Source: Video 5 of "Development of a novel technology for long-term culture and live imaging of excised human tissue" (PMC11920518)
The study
The authors keep pieces of excised human abdominal skin alive by infusing culture medium into the tissue through microneedles, and image the unfixed tissue by confocal microscopy on a stage culture device fitted with the microneedle attachment.

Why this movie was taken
It is part of the time-lapse imaging of the epidermal–dermal junction region, with epidermis and dermis in one field. No drug or wound treatment is described. Blue: cell nuclei (NucBlue); green: cell membranes (CellMask); red: mitochondria (MitoTracker) together with autofluorescence of elastic fibres, so red is not one structure only. Single panel; individual structures are not labelled in the frames. Scale bar 50 µm. The clock at lower right (h:mm:ss) runs from 0:00:00 to 23:37:53 over 32 frames, so roughly 46 min per frame if evenly spaced (interval not stated).

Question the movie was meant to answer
What do cells in the epidermis and in the dermis of cultured excised skin do over about a day, and does their position or shape change?

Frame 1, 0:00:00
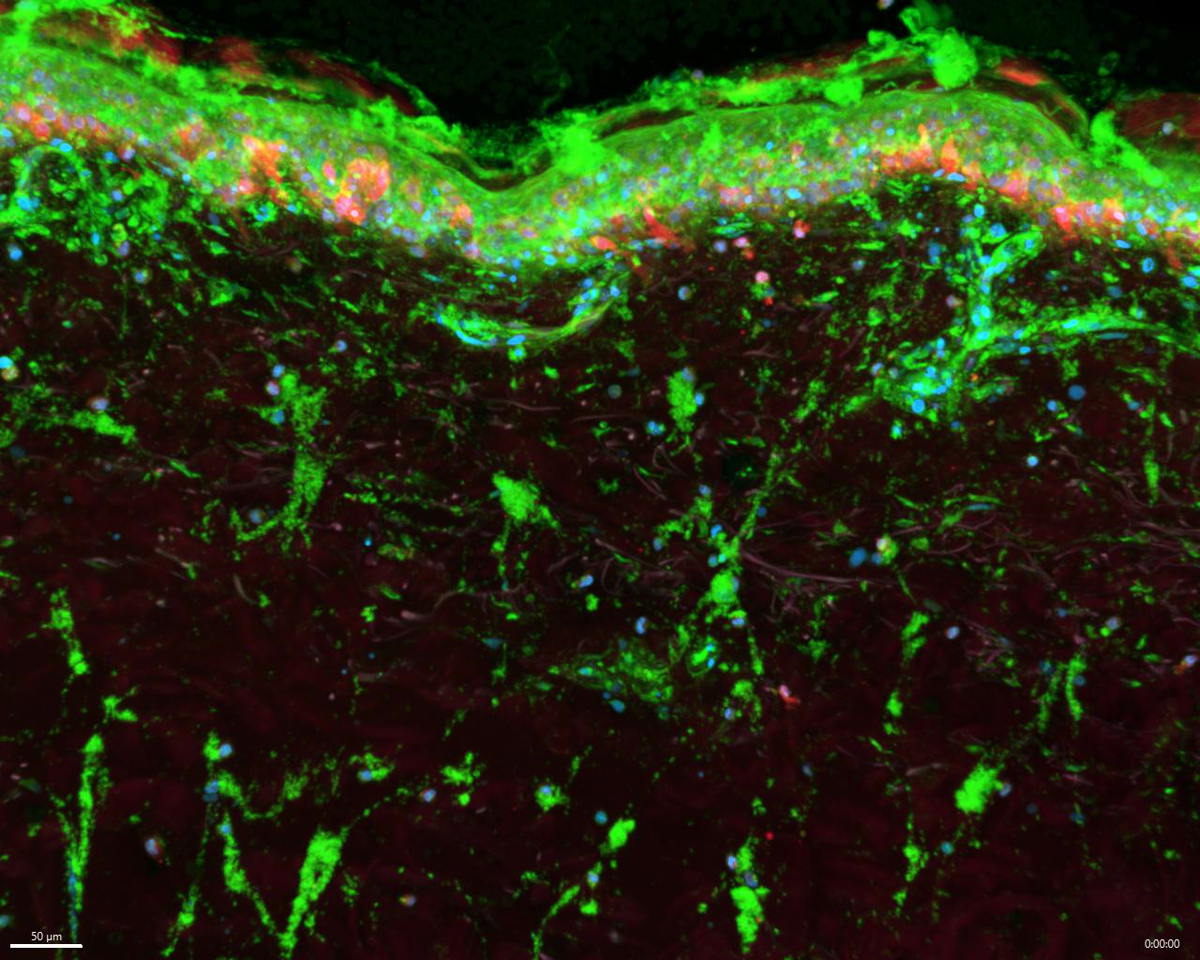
This excised skin keeps its two-part architecture: a stratified epidermis over a collagen-rich dermis. Normally, basal keratinocytes divide on the basement membrane, and their daughters move outward, flatten and cornify. Beneath them, fibroblasts maintain the matrix, while vessels feed the avascular epidermis by diffusion. Excision stopped that blood flow, so medium from the microneedles must now supply oxygen and nutrients; the movie tests whether cells hold their position and shape for a day on that supply.

At the start the epidermis is continuous, with nuclei crowded in its lower layers and CellMask-stained sheets of cornified cells peeling at the surface. MitoTracker-channel signal is strongest in patches of basal and lower suprabasal cells, suggesting polarized, working mitochondria there, although uneven dye entry could also make it patchy. The upper dermis contains a branched cord lined by elongated nuclei and rich in membrane, probably a small vessel with its endothelium and perivascular cells. Deeper down, nuclei are sparse, as expected where matrix dominates, and the faint wavy strands are probably autofluorescent elastic fibres. Isolated rounded dermal nuclei, some with strong MitoTracker-channel signal, could belong to immune cells or to injured cells; one frame cannot show which, or whether any cell is moving. Some granular membrane-dye clumps lack clear nuclei and may be debris or trapped dye.

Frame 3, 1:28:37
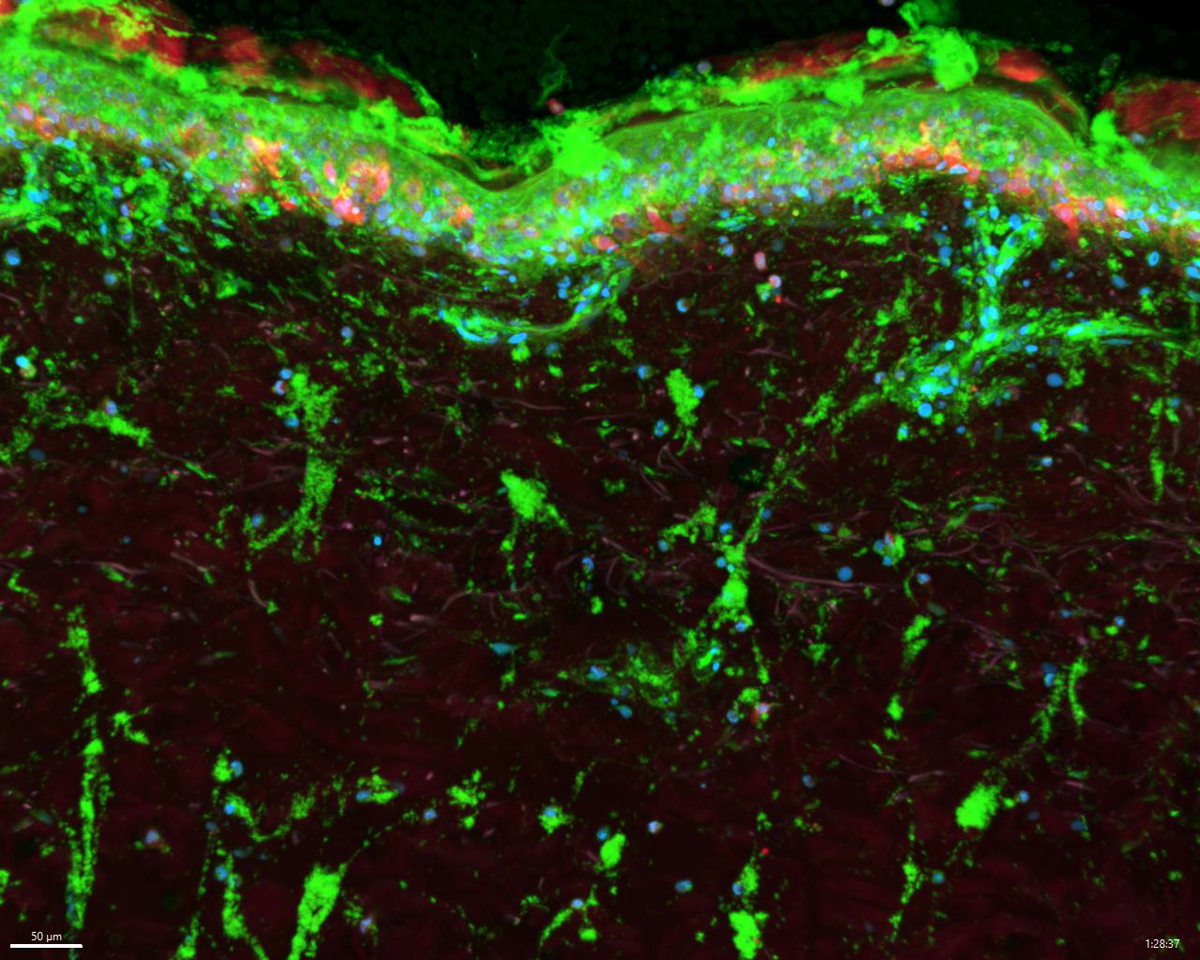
The excised dermis is changing shape while some of its cells probably move through it. Membrane-rich clumps in the central deep dermis have slid about 11-15 µm away from the epidermis, whereas the epidermal surface and upper dermis have barely shifted along that axis. The tissue is therefore stretching in depth, perhaps by taking up infused medium or relaxing after excision; a tilt of the optical plane could add to it. Deep nuclei carried by this slide are not migrating. In the mid-dermis, however, two compact nuclei near the wavy fibres left their places relative to fibres and clumps close by, and others now sit against a membrane-rich clump there. This favours migrating immune cells for some of the rounded nuclei, although cells entering the plane could look the same. The image stamped 0:44:19 repeats the first one, so the start and speed of these movements are unknown.

The epidermis stays continuous and keratinocytes keep their layering. Their basal MitoTracker-channel patches persist but have already begun to dim. The branched vessel-like cord keeps its form. The surface flakes are brighter in this channel and lie slightly further out, probably through dye binding, autofluorescence or swelling, because cornified cells lack working mitochondria.

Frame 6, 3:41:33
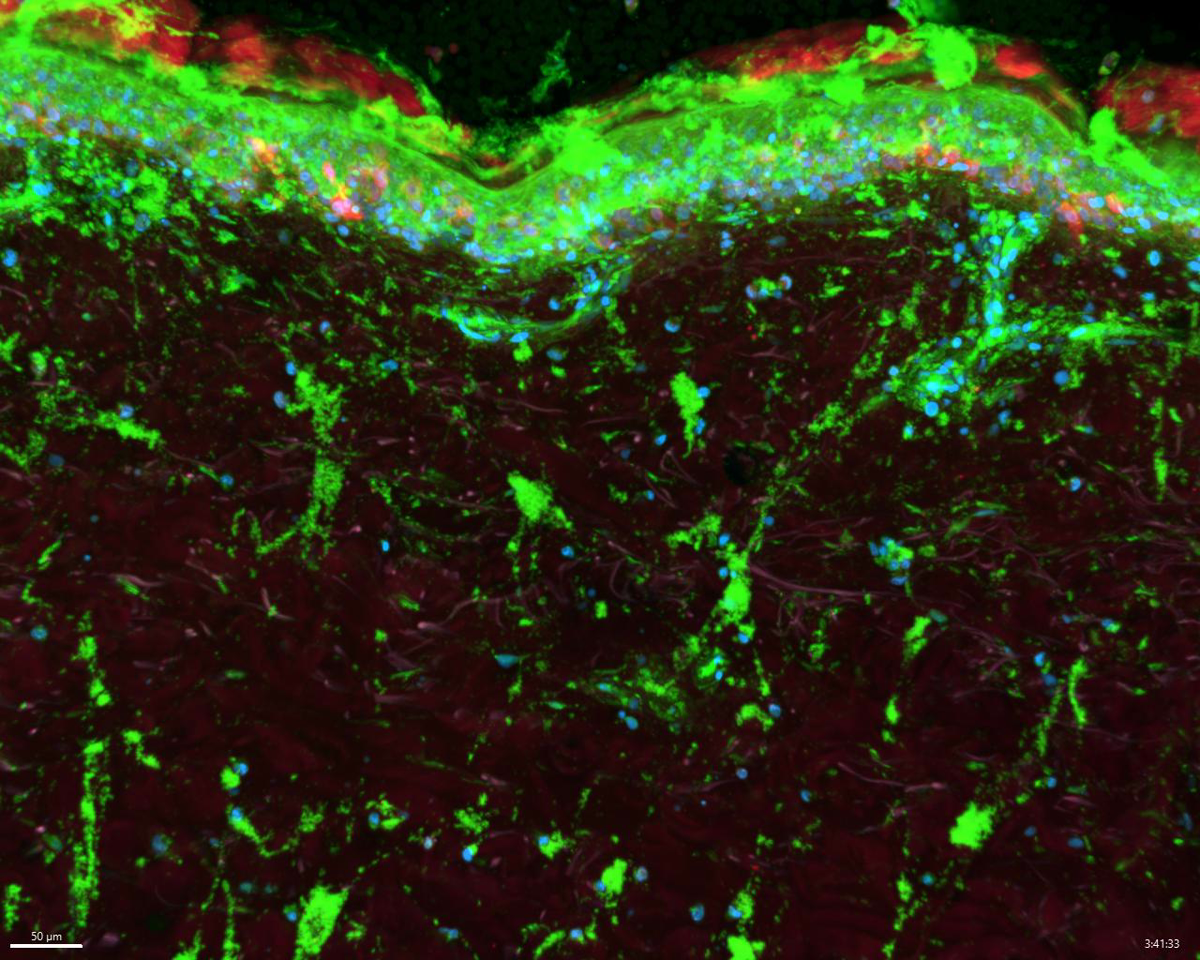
Motile dermal cells are regrouping inside a dermis that is still stretching. About seven compact nuclei now surround a membrane-rich clump beside the elastic fibres in the mid-dermis, where two or three lay at the start, and the rounded cells under the epidermis have rearranged into a short row around another clump. Clumps in the central deep dermis slid a further 13-18 µm away from the epidermis, and a wedge-shaped nucleus, probably a fibroblast, was carried deeper with the matrix around it. Such smooth, shared sliding cannot bring separate nuclei together around one clump, so cell movement remains the better explanation. Resident leukocytes meeting at a perivascular site or at debris would fit, though cells entering the optical plane could add to the cluster.

Keratinocytes keep their layering, but their basal MitoTracker-channel patches have faded steadily through the interval, and the rounded dermal cells have also lost much of this signal. Over the same time surface flakes became brighter and thicker and more elastic fibres became visible, so a general loss of detection is unlikely. Partial mitochondrial depolarization is possible, but dye loss or bleaching could do the same; with architecture intact, this alone does not indicate cell death.

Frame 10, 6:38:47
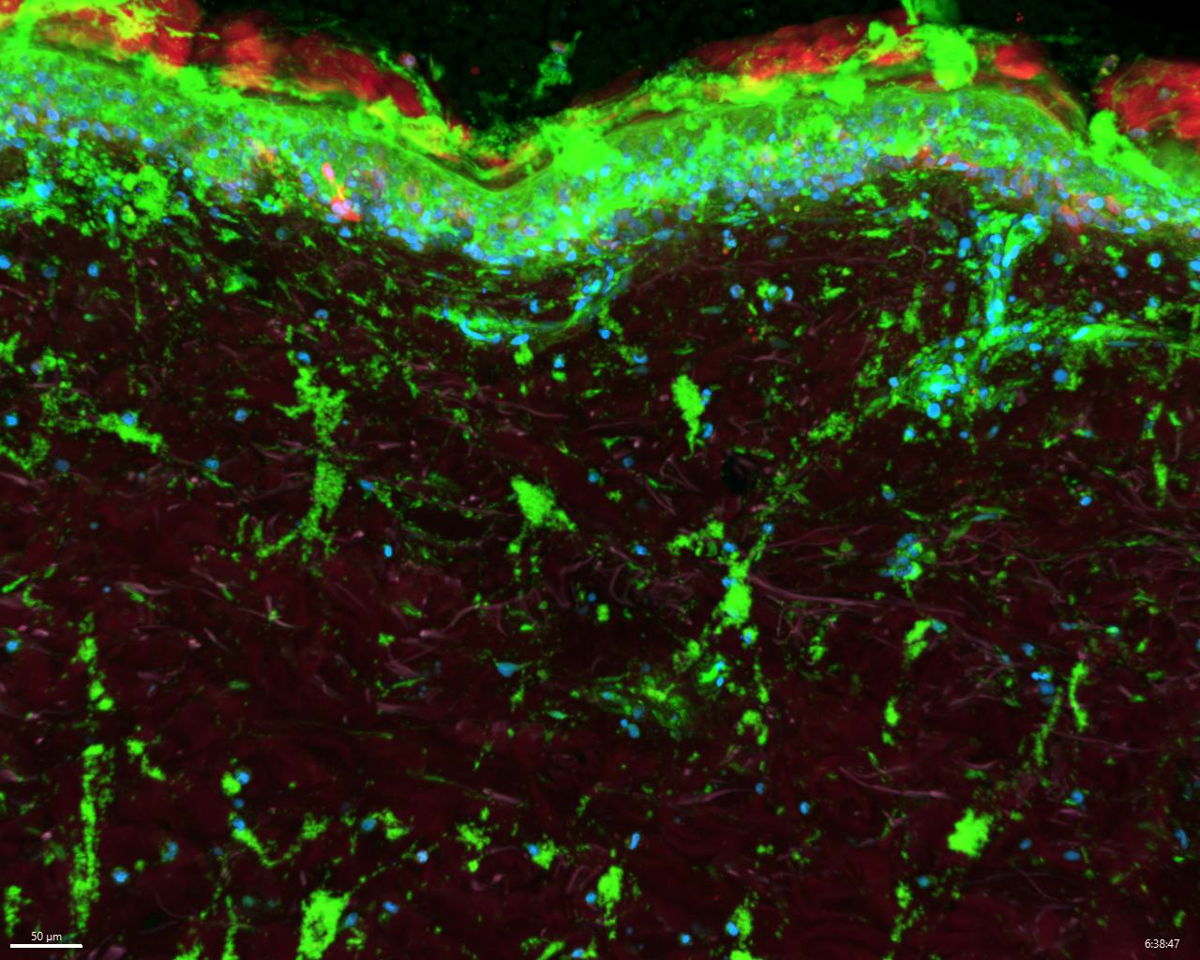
Dermal cells show two kinds of motility, and one nucleus under the epidermis is breaking up. The mid-dermal cluster near the elastic fibres shifted by about 8 µm while clumps and fibres beside it barely moved. Its membrane-dye signal moved with the nuclei, so gathering at fixed debris is less likely; this signal is probably the cells' own membranes or material they carry. Adhesive contacts between leukocytes, such as T cells and dendritic cells, could hold such a group together, but no marker identifies them. Below the epidermis, the row of rounded cells loosened as one nucleus left it, and several show crescent-shaped nuclei.

Just beneath the epidermis, a two-lobed nucleus that stayed in place divided into several bright pieces, and from about 5:10 a small body strong in the MitoTracker channel appeared at its side. Apoptotic fragmentation would fit a cell that does not move; the lobing of a granulocyte is the alternative.

The deep dermis slid only about 4-10 µm further, so the early stretching is ending. Keratinocytes keep their layering, while most basal MitoTracker-channel patches faded further and one stays bright. Dye leakage, bleaching or declining mitochondrial polarization could cause this patchy loss.

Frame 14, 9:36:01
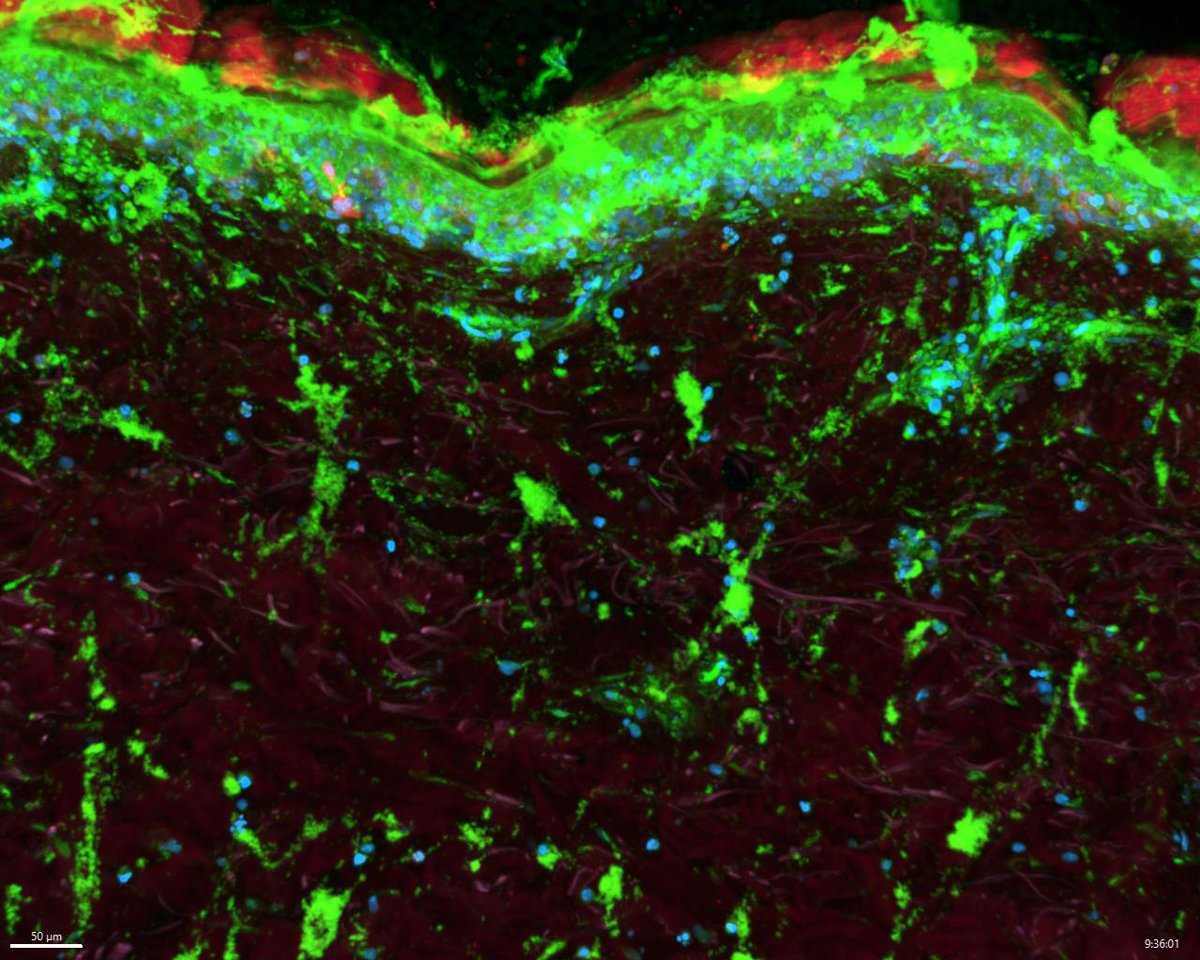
Some dermal cells still move in bursts and pauses, while a stationary nucleus beneath the epidermis has broken into about six rounded pieces. The break-up was complete by about 8:07, with the body strong in the MitoTracker channel enlarging beside it, and the pieces then kept their places. Nuclear condensation and fragmentation are hallmarks of apoptosis (PMC2713420), so death is now more likely than granulocyte lobing for this cell. Nearby, a pale oval nucleus became bright and two-lobed without moving, perhaps also condensing.

The row of rounded cells came apart first: one cell left, two nuclei lay close together by 8:07, and these then barely moved for 90 minutes. The mid-dermal cluster loosened and its nuclei spread around membrane-rich material, which fits cells crawling over one another or over shared material better than a tightly adherent group. Below the vessel-like cord, one or two nuclei edged slowly deeper. Stop-and-go movement is known in tissue leukocytes, so it is plausible here.

The probable fibroblast, elastic fibres and cord shifted by only a few micrometres, and keratinocytes keep their layering. Even the brightest basal MitoTracker-channel patch has dimmed, which still cannot separate dye loss or bleaching from falling mitochondrial polarization.

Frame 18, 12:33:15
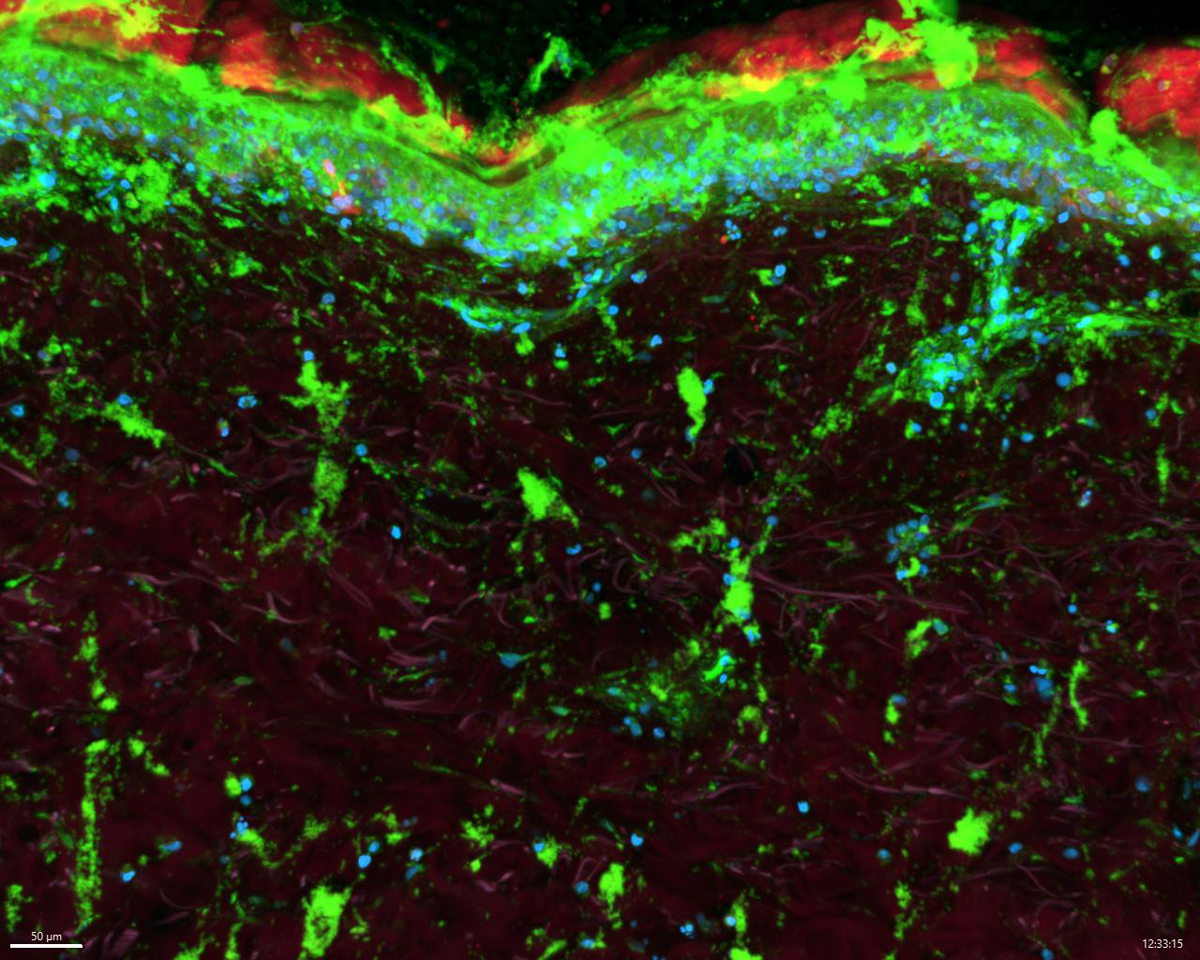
More dermal nuclei are condensing while most cells slow down. Below the vessel-like cord, a compact nucleus that had stayed in one place shrank, brightened and split within the last 90 minutes. Farther along the dermis, one rounded nucleus kept its size until the last interval, when a smaller, brighter, divided body with mixed signals took its place. Both would fit apoptotic condensation; a different cell entering the plane is less likely to explain two such changes in place. The second cell's neighbour has a nucleus in several small pieces throughout, from lobing as in granulocytes or from fragmentation. Beneath the epidermis, the pieces of the fragmented nucleus stay together.

Other cells remain mobile. Beside the branched, membrane-rich strand near the elastic fibres, two nuclei crept 7-9 µm relative to the nearest landmarks, mostly toward the epidermis. In the mid-dermal cluster, nuclei have crowded to one side of the membrane-rich material, weakening the idea that they carry it. One rounded cell left the subepidermal group. By now roughly 85-90% of dermal nuclei move less than 3 µm between frames, after correction for tissue drift.

Keratinocyte layering holds. The superficial dermis, with the vessel-like cord, has shifted about 5 µm toward the surface.

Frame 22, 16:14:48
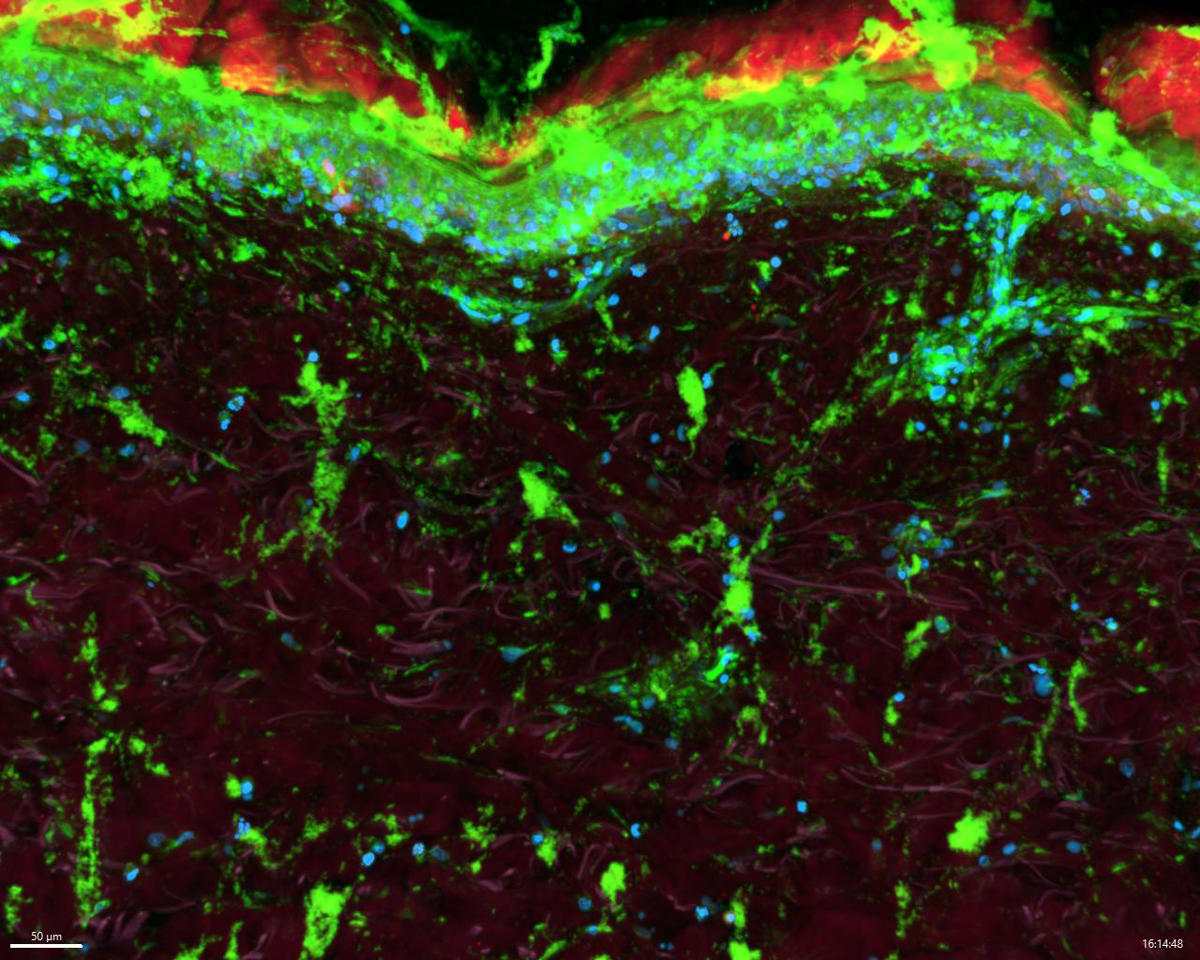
Nuclear fragmentation has advanced in one dermal cell, while another with a segmented nucleus is still able to move. Below the vessel-like cord, the nucleus that condensed earlier now lies in several small pieces at the same spot, which makes apoptosis the likeliest reading there. In contrast, the cell whose nucleus is split into several pieces approached its nearly stationary neighbour by about 9 µm, just over half of it in the last 45 minutes. It kept its segmented nucleus on the way, which slightly favours a motile granulocyte over passive fragmentation, although a phagocyte carrying dead-cell fragments could look similar. The neighbour remains a small, divided nucleus, so apoptosis is still possible there.

Beside the branched membrane-rich strand, one nucleus stayed at the tip while another edged about 5 µm and became more elongated, as if squeezing through matrix. The mid-dermal cluster loosened again, its nuclei rearranging around the membrane-rich material without leaving, which fits local searching or repeated contact. The cells remaining beneath the epidermis hardly moved.

The vessel-like cord and superficial dermis moved another 5-7 µm toward the surface, as the cornified layer thickened markedly outside them. Keratinocyte layering and one faint basal MitoTracker-channel patch persist.

